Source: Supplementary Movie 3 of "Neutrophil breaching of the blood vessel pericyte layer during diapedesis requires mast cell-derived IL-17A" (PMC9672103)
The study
The authors use confocal intravital microscopy of the cremaster muscle of living, anaesthetised mice to follow neutrophils at the walls of inflamed venules, and test whether perivascular mast cells affect how they behave there.

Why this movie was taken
It is an example from mice with normal mast cells, in a post-capillary venule 2 h after local TNF (300 ng). The mouse is LysM-EGFP-ki;α-SMA-RFPcherry-Tg. Green: neutrophils (GFP). Magenta: pericytes and smooth muscle cells (RFP). Dark blue: endothelial cell junctions (injected anti-CD31). Cyan: mast cells (injected anti-CD117). It is a 3D rendering with luminal and interstitial views. The opening frame is an overview (scale bar 20 µm); the last is a close-up of one neutrophil (scale bar 8 µm) without visible blue. The close-up clock ends at 00:14, probably h:min; the units are not stated. Text labels appear on some frames.

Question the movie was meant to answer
How does a neutrophil behave at the wall of an inflamed venule, and where is it relative to endothelial junctions, pericytes and mast cells?

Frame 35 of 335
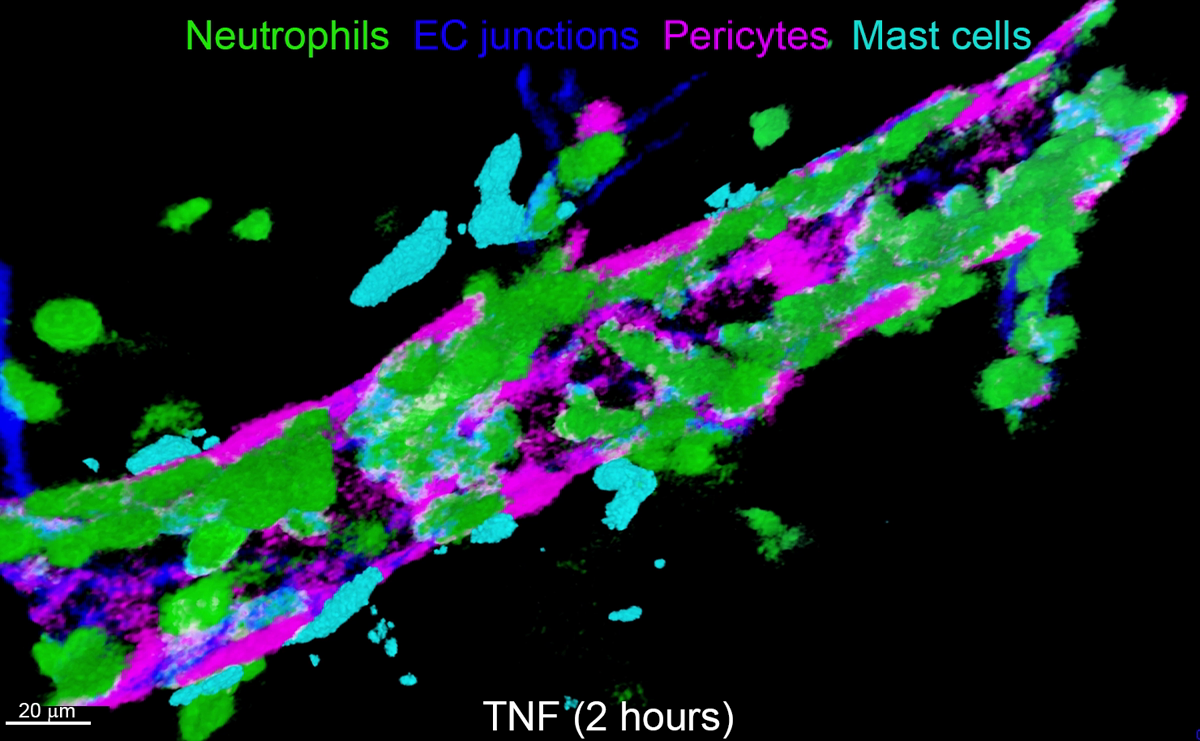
This post-capillary venule is two hours into a TNF response, with neutrophils crowding its wall and some apparently already in the tissue. The wall has an inner endothelium, whose junctions are marked by CD31, and an outer, incomplete sleeve of RFP-expressing pericytes sharing a basement membrane with it. In inflamed venules generally, TNF makes the endothelium display selectins, ICAM-1 and chemokines; neutrophils roll, arrest through β2 integrins, crawl, squeeze mostly through endothelial junctions, then move along pericytes to gaps in the sleeve.

Here GFP-positive neutrophils lie singly and in packed, partly merged clusters along much of the vessel, consistent with strong adhesion, although this projection cannot show which are luminal and which lie beneath the endothelium. Several rounded or elongated neutrophils sit clear of this wall, probably after crossing it, though some lie beside neighbouring small vessels. CD117-labelled mast cells lie outside, several against the pericyte layer, close enough to deliver mediators to the wall; their smaller fragments could be processes or released material. Pale blue patches over neutrophils may be overlapping labels rather than mast cells.

A still frame shows no direction of movement. The movie can now test whether a neutrophil completes its crossing, and where relative to junctions, pericytes and mast cells.

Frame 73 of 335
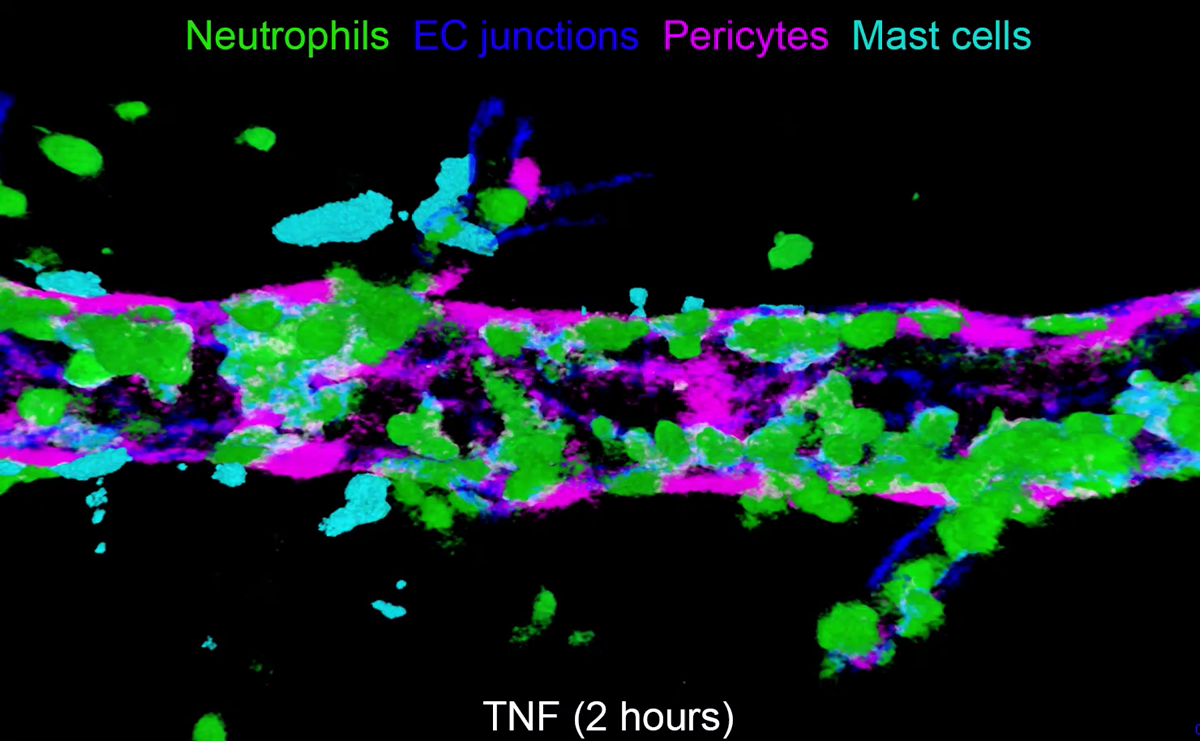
The neutrophils show no convincing migration here: single cells, clusters and mast cells keep the same neighbours while the rendering turns, so this is probably one time point seen from new angles, and the lack of movement says nothing about crawling speed.

The turned view clarifies the wall's layers. Along both edges, many neutrophils lie level with or inside the pericyte sleeve, some bulging toward the poorly labelled interior, probably the lumen. This fits cells that have arrested on the endothelium or are held between it and the pericytes. Others protrude beyond the sleeve, perhaps leaving through its gaps. Mast cells remain on the outer face, where their mediators could reach pericytes and emerging neutrophils.

One correction to my earlier reading: the neutrophils strung below the venule lie between paired CD31-positive lines, so they are probably in or on a side branch rather than free in the tissue. No crossing has yet been seen.

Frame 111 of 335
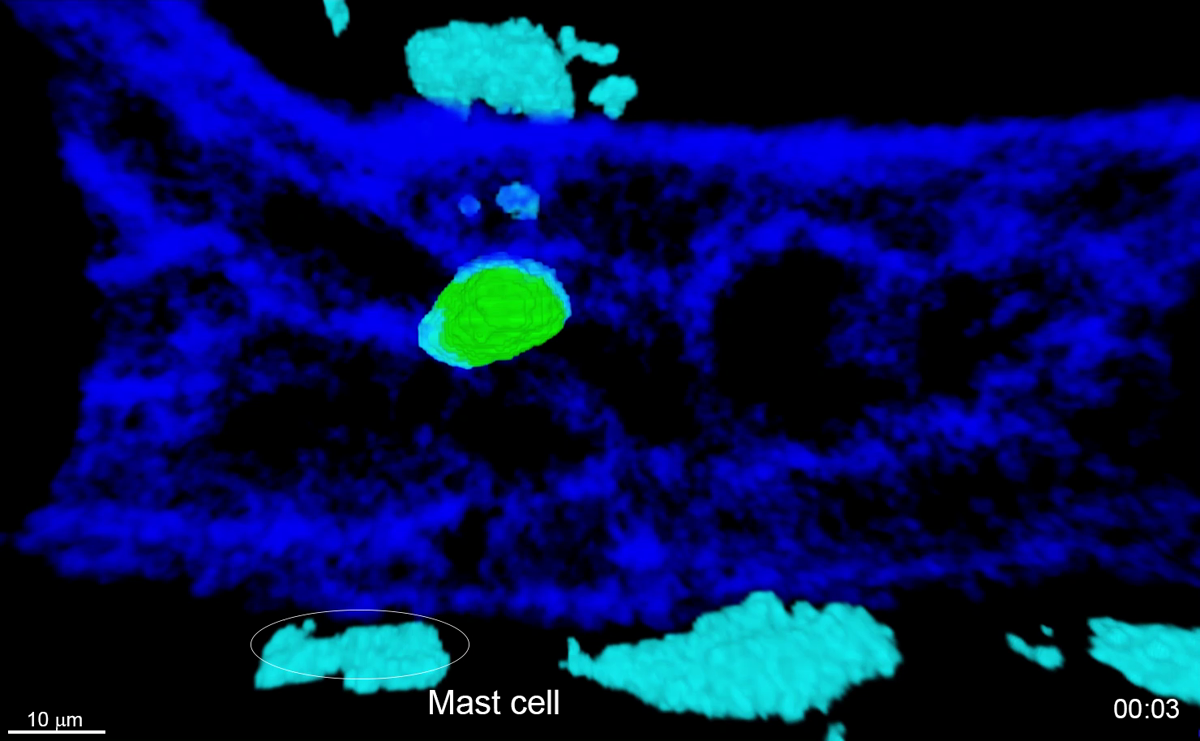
One neutrophil is now singled out on the endothelium, apparently still in contact with the venular wall. The pericytes and other neutrophils have been removed from the rendering, so their loss is not emigration. Without the pericyte sleeve, CD31 outlines the endothelial cells as a mesh of junctions around unlabelled cell bodies. The neutrophil, about 15 by 10 µm, is compact and slightly elongated, and a junctional strand runs up to it. That would suit a cell arrested or crawling on the lumen and probing for an exit, but the overlap alone cannot show that it has entered the junction.

The pale rim follows this neutrophil's outline, strengthening the case for overlapping labels there, perhaps CD31 carried by the neutrophil itself, rather than a mast cell. The mast cells, one of them circled, flank the outside of the wall, so any influence at this stage would probably have to be through diffusing mediators. The neutrophil has shown no clear movement or shape change yet.

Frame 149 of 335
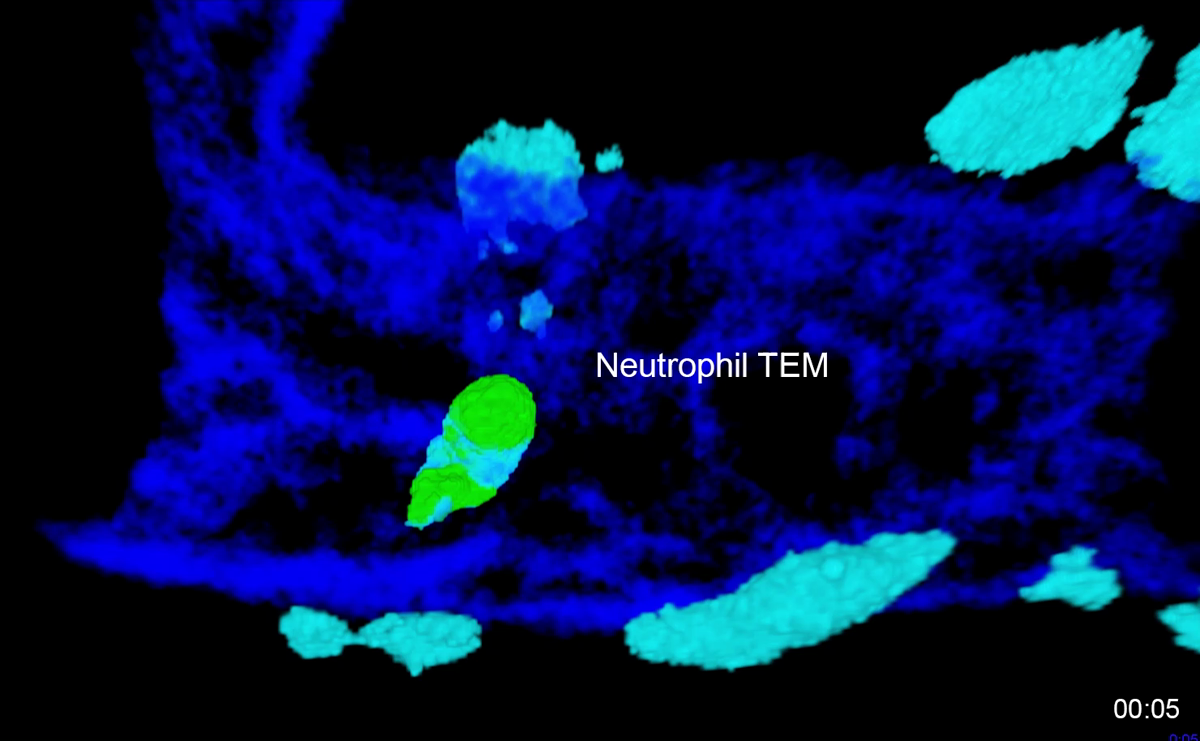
The neutrophil now polarises and starts what the authors label transendothelial migration (TEM). It first draws into a rounder shape near the junctional strand. By the next distinct shape, probably about a minute later, it has thrust out a tapered process that stretches it to roughly 20 µm, while its rounded rear stays almost in place. It then holds this form, and the later tilt is only a change of view.

Actin assembly probably drives the front outward, with β2-integrin contacts providing grip and myosin II later hauling the bulky nucleus and rear through. The pale label now lies mainly around the waist between front and rear. It could mark CD31-rich membrane where endothelium hugs the passing cell, but the rear sits beside the junction rather than clearly inside it, so the exact portal remains unproven.

The front points toward the side of the wall where the circled mast cell lies, but without contact. A guiding gradient is possible, though one direction in one cell cannot show it.

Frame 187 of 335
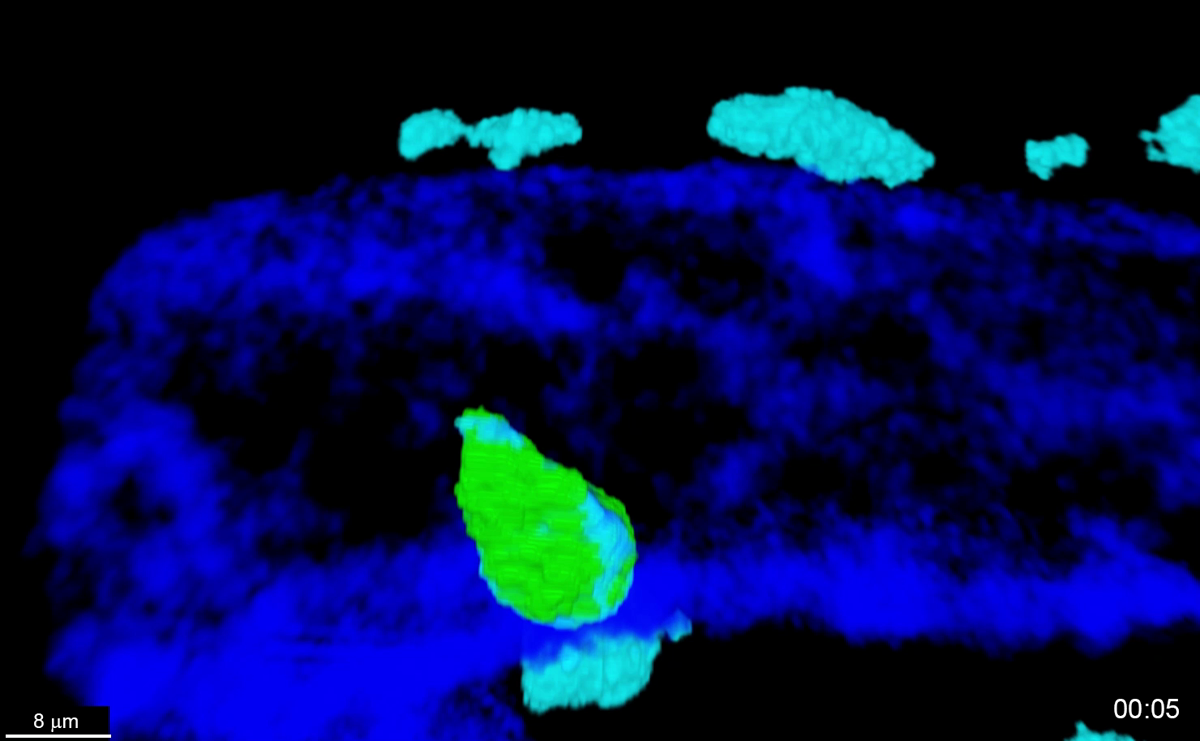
At this single time point, the neutrophil probably already spans the endothelium. The clock stays at 00:05 while the rendering turns to what appears to be the interstitial side, so its new outline reflects the viewpoint, not movement. From here, a broad, smooth cell body stands in front of the CD31 mesh, unlike the rounded portion and narrow waist seen from the opposite side. Much of its volume, probably including lobes of the flexible nucleus, may therefore have passed through already, with the waist marking the constriction at the pore. The CD31 network looks continuous around the cell, consistent with a local opening that endothelial cells seal around it, though overlap still hides the portal.

This revises my earlier picture of a bulky rear waiting on the lumen while only a thin process advanced. The turn also swaps the two edges of the wall: the circled mast cell, recognisable by its two lobes, now lies beyond the taper, so the front still points roughly toward it, about 18 µm away. Another mast cell seems almost to touch the blunt end, but the luminal view of the same moment put its main body well over 10 µm away, so that closeness is mostly projection.

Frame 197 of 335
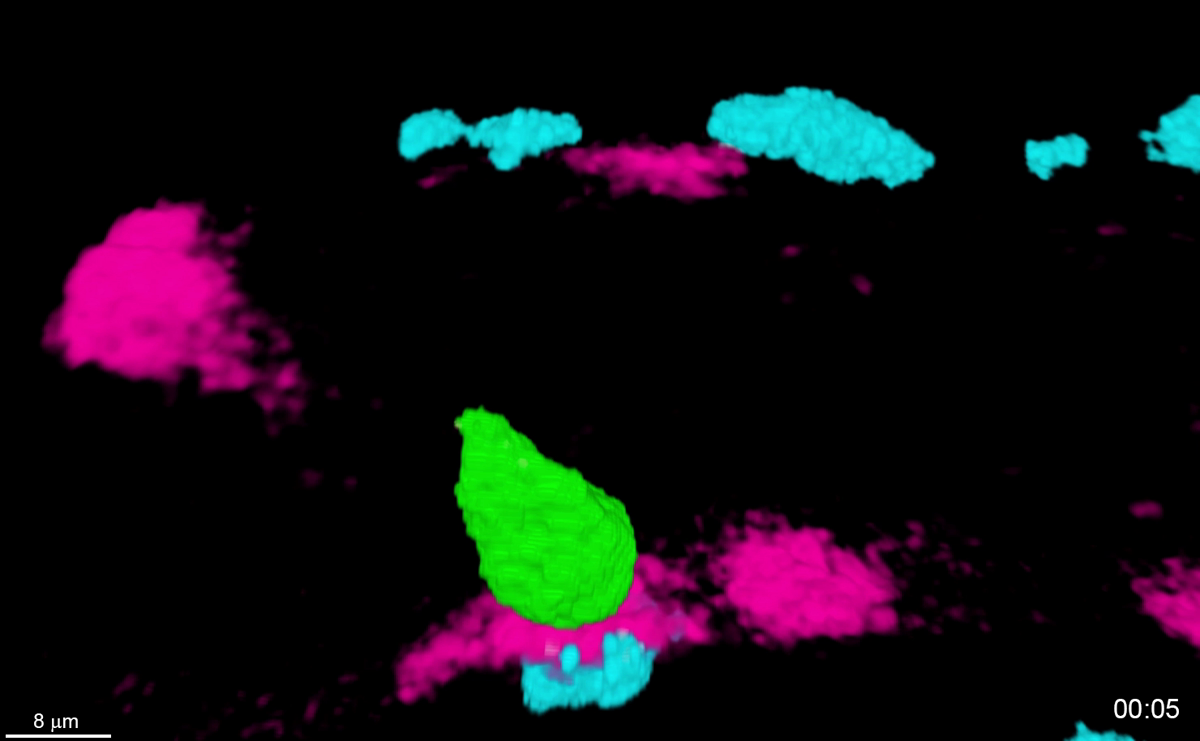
The neutrophil has not advanced: the clock still reads 00:05 and its outline is unchanged while CD31 is faded out and the pericyte layer restored. This shows what it faces next. Its blunt end overlaps a strip of RFP-positive pericyte, so this part of the cell may lie against the sleeve, though depth is uncertain. The mast cell across the strip looks only a few micrometres off, but from the lumen its main body lay well over 10 µm away at this same moment. Only two small CD117-positive fragments come close, about 6 µm from the blunt end in either view. Mast-cell mediators could still diffuse across such distances, but no exchange is visible.

The pale patches on the neutrophil vanish with CD31 while the mast cells remain, so they were CD31 overlap, not mast-cell material.

Much of the cell's tapered part lies over an area without pericyte signal, possibly a gap in the sleeve, although dim, thin processes may fall below the display threshold. In inflamed venules generally, neutrophils crawl along pericytes to such gaps (PMC6530229); whether this one does remains to be seen.

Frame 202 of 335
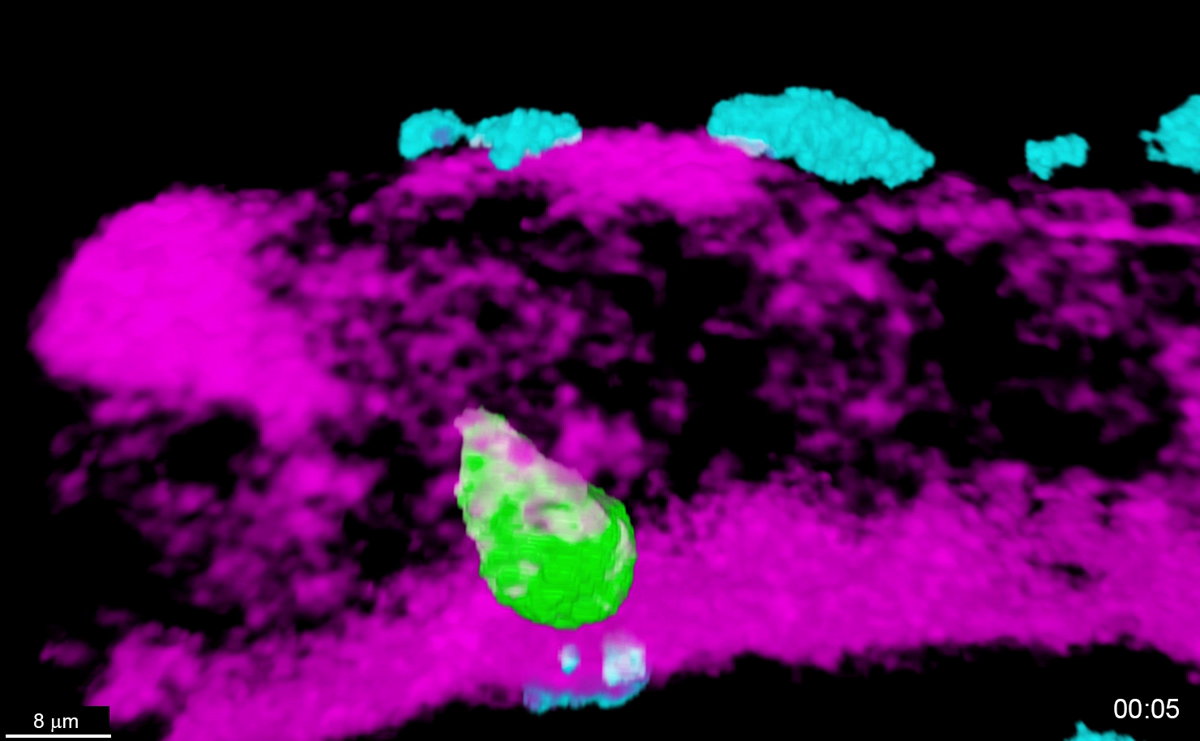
The neutrophil is still paused at 00:05 with an unchanged outline. The pericyte layer has not grown; its display has been strengthened, so dim RFP now joins what looked like isolated patches into a broad, irregular sleeve. The strong regions are probably α-SMA-rich cell bodies or overlapping wall, and the faint mesh thin processes, although some may be background.

This weakens my suggestion that the tapered part lay over a gap: pericyte signal now surrounds it and overlaps it in pale patches, while much of the blunt end stays clear. The neutrophil therefore probably lies against the sleeve, with its taper partly under or among pericyte processes. That fits a cell between endothelium and pericytes that has not yet passed the second barrier, though the view cannot fix depth.

Small dark openings remain in the mesh and could serve as exits. RFP now veils the main body of the mast cell beyond the blunt end while its two small fragments stay visible. That body probably lies round the curve of the wall, behind the sleeve from this angle, so the overlap does not show it pressed against the pericyte beside the neutrophil.

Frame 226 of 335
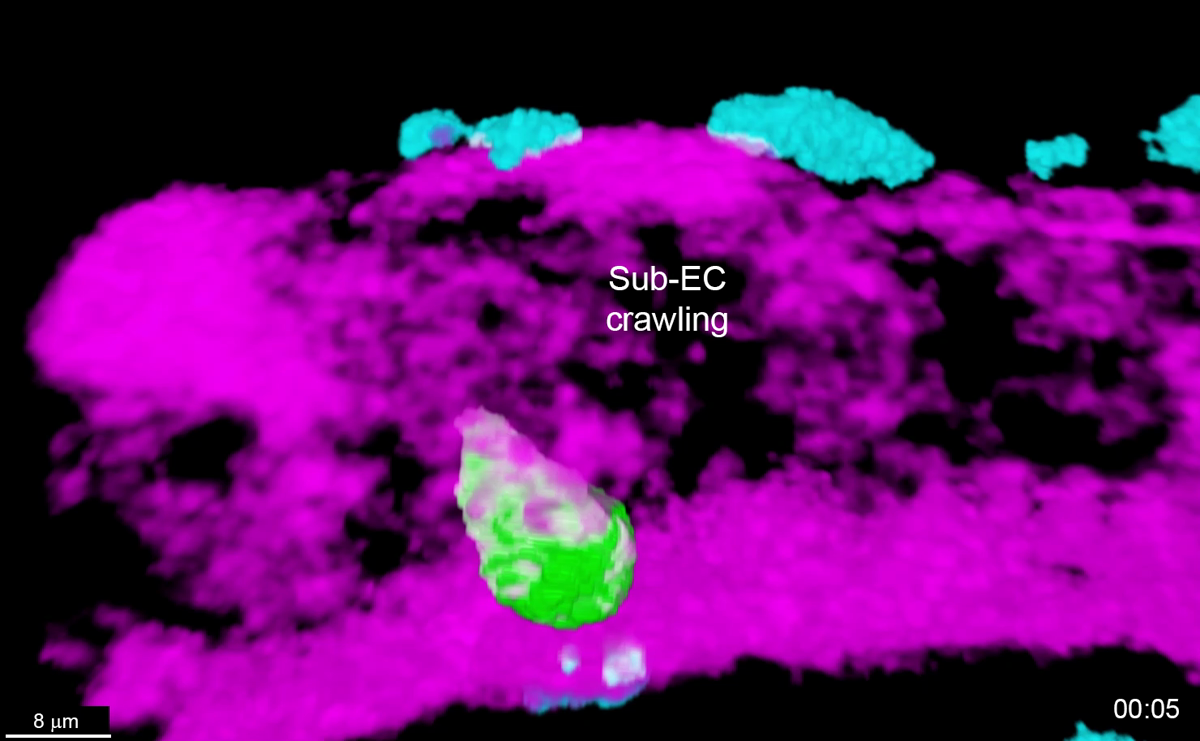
The neutrophil has not moved or changed shape, and the clock still reads 00:05. The authors' label now names the next phase, sub-endothelial crawling, which places the cell between endothelium and pericyte sleeve. That supports my reading that it has got through the first barrier but not the second.

A further brightening of RFP extends the pericyte veil over almost the whole taper, while much of the blunt end stays clear. The taper is therefore probably tucked beneath thin pericyte processes. The bare end could lie where the sleeve is thinner, or simply at a different depth from the strong pericyte band beside it.

In TNF-inflamed venules studied elsewhere, neutrophils crawl along pericyte processes using LFA-1 and Mac-1 on pericyte ICAM-1, helped by pericyte-derived CXCL1. Whether this cell does so, and whether it goes toward a mast cell, can be judged only once the clock runs again.

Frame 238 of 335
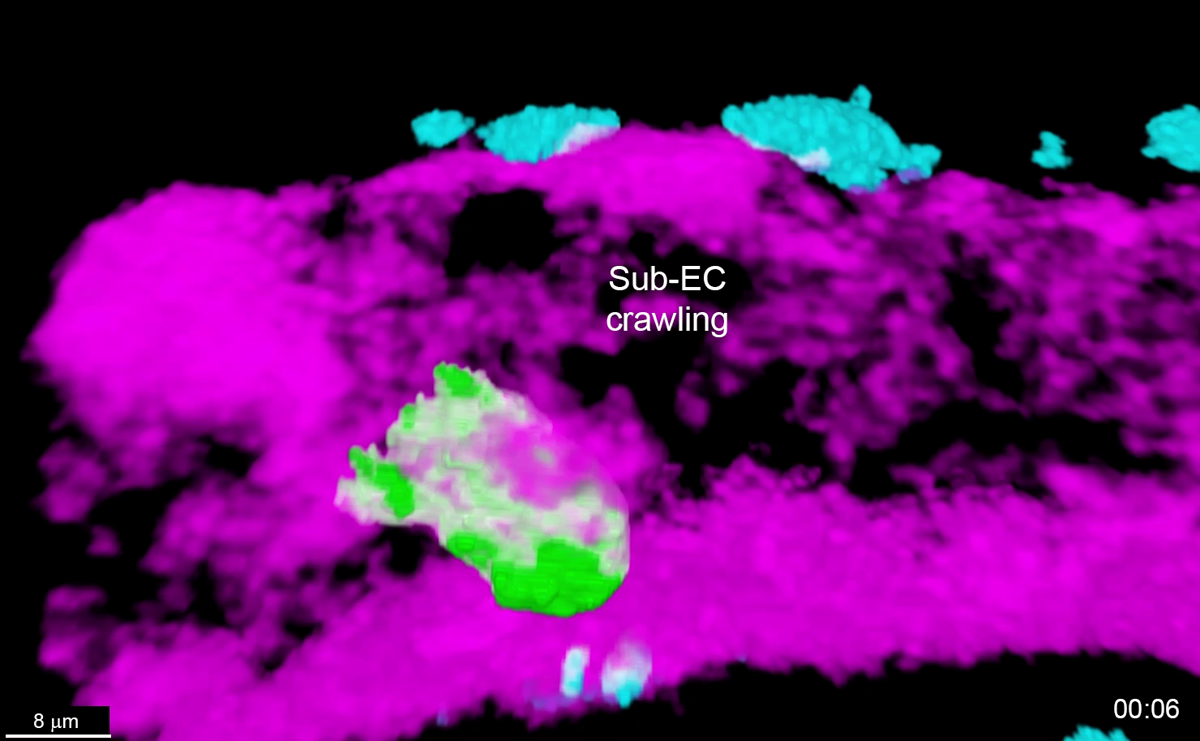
The neutrophil has begun to spread along the wall beneath the pericyte sleeve. In one step, probably about a minute, its single taper becomes a broad, ragged front with at least two lobes. One extends a few micrometres beyond the old tip and another roughly 9 µm sideways, while the rounded rear shifts only about 1 µm. The cell now spans about 23 µm and holds this shape, so this is front extension more than travel.

Branched actin probably drives the competing lobes as they probe the pericyte surface, and the larger outline suggests flattening between the two layers. RFP overlaps most of the body, supporting a sub-endothelial position, while the lobe tips and rear look clear. The tips could be probing thin spots, but no exit is visible.

The front extends away from the mast-cell fragments near its rear and toward the wall edge where the circled mast cell lies, narrowing that gap from about 18 to 16 µm, too little to count as guidance. A larger pericyte opening appears elsewhere, below a mast cell; one time point cannot separate remodelling from fluctuating dim signal.

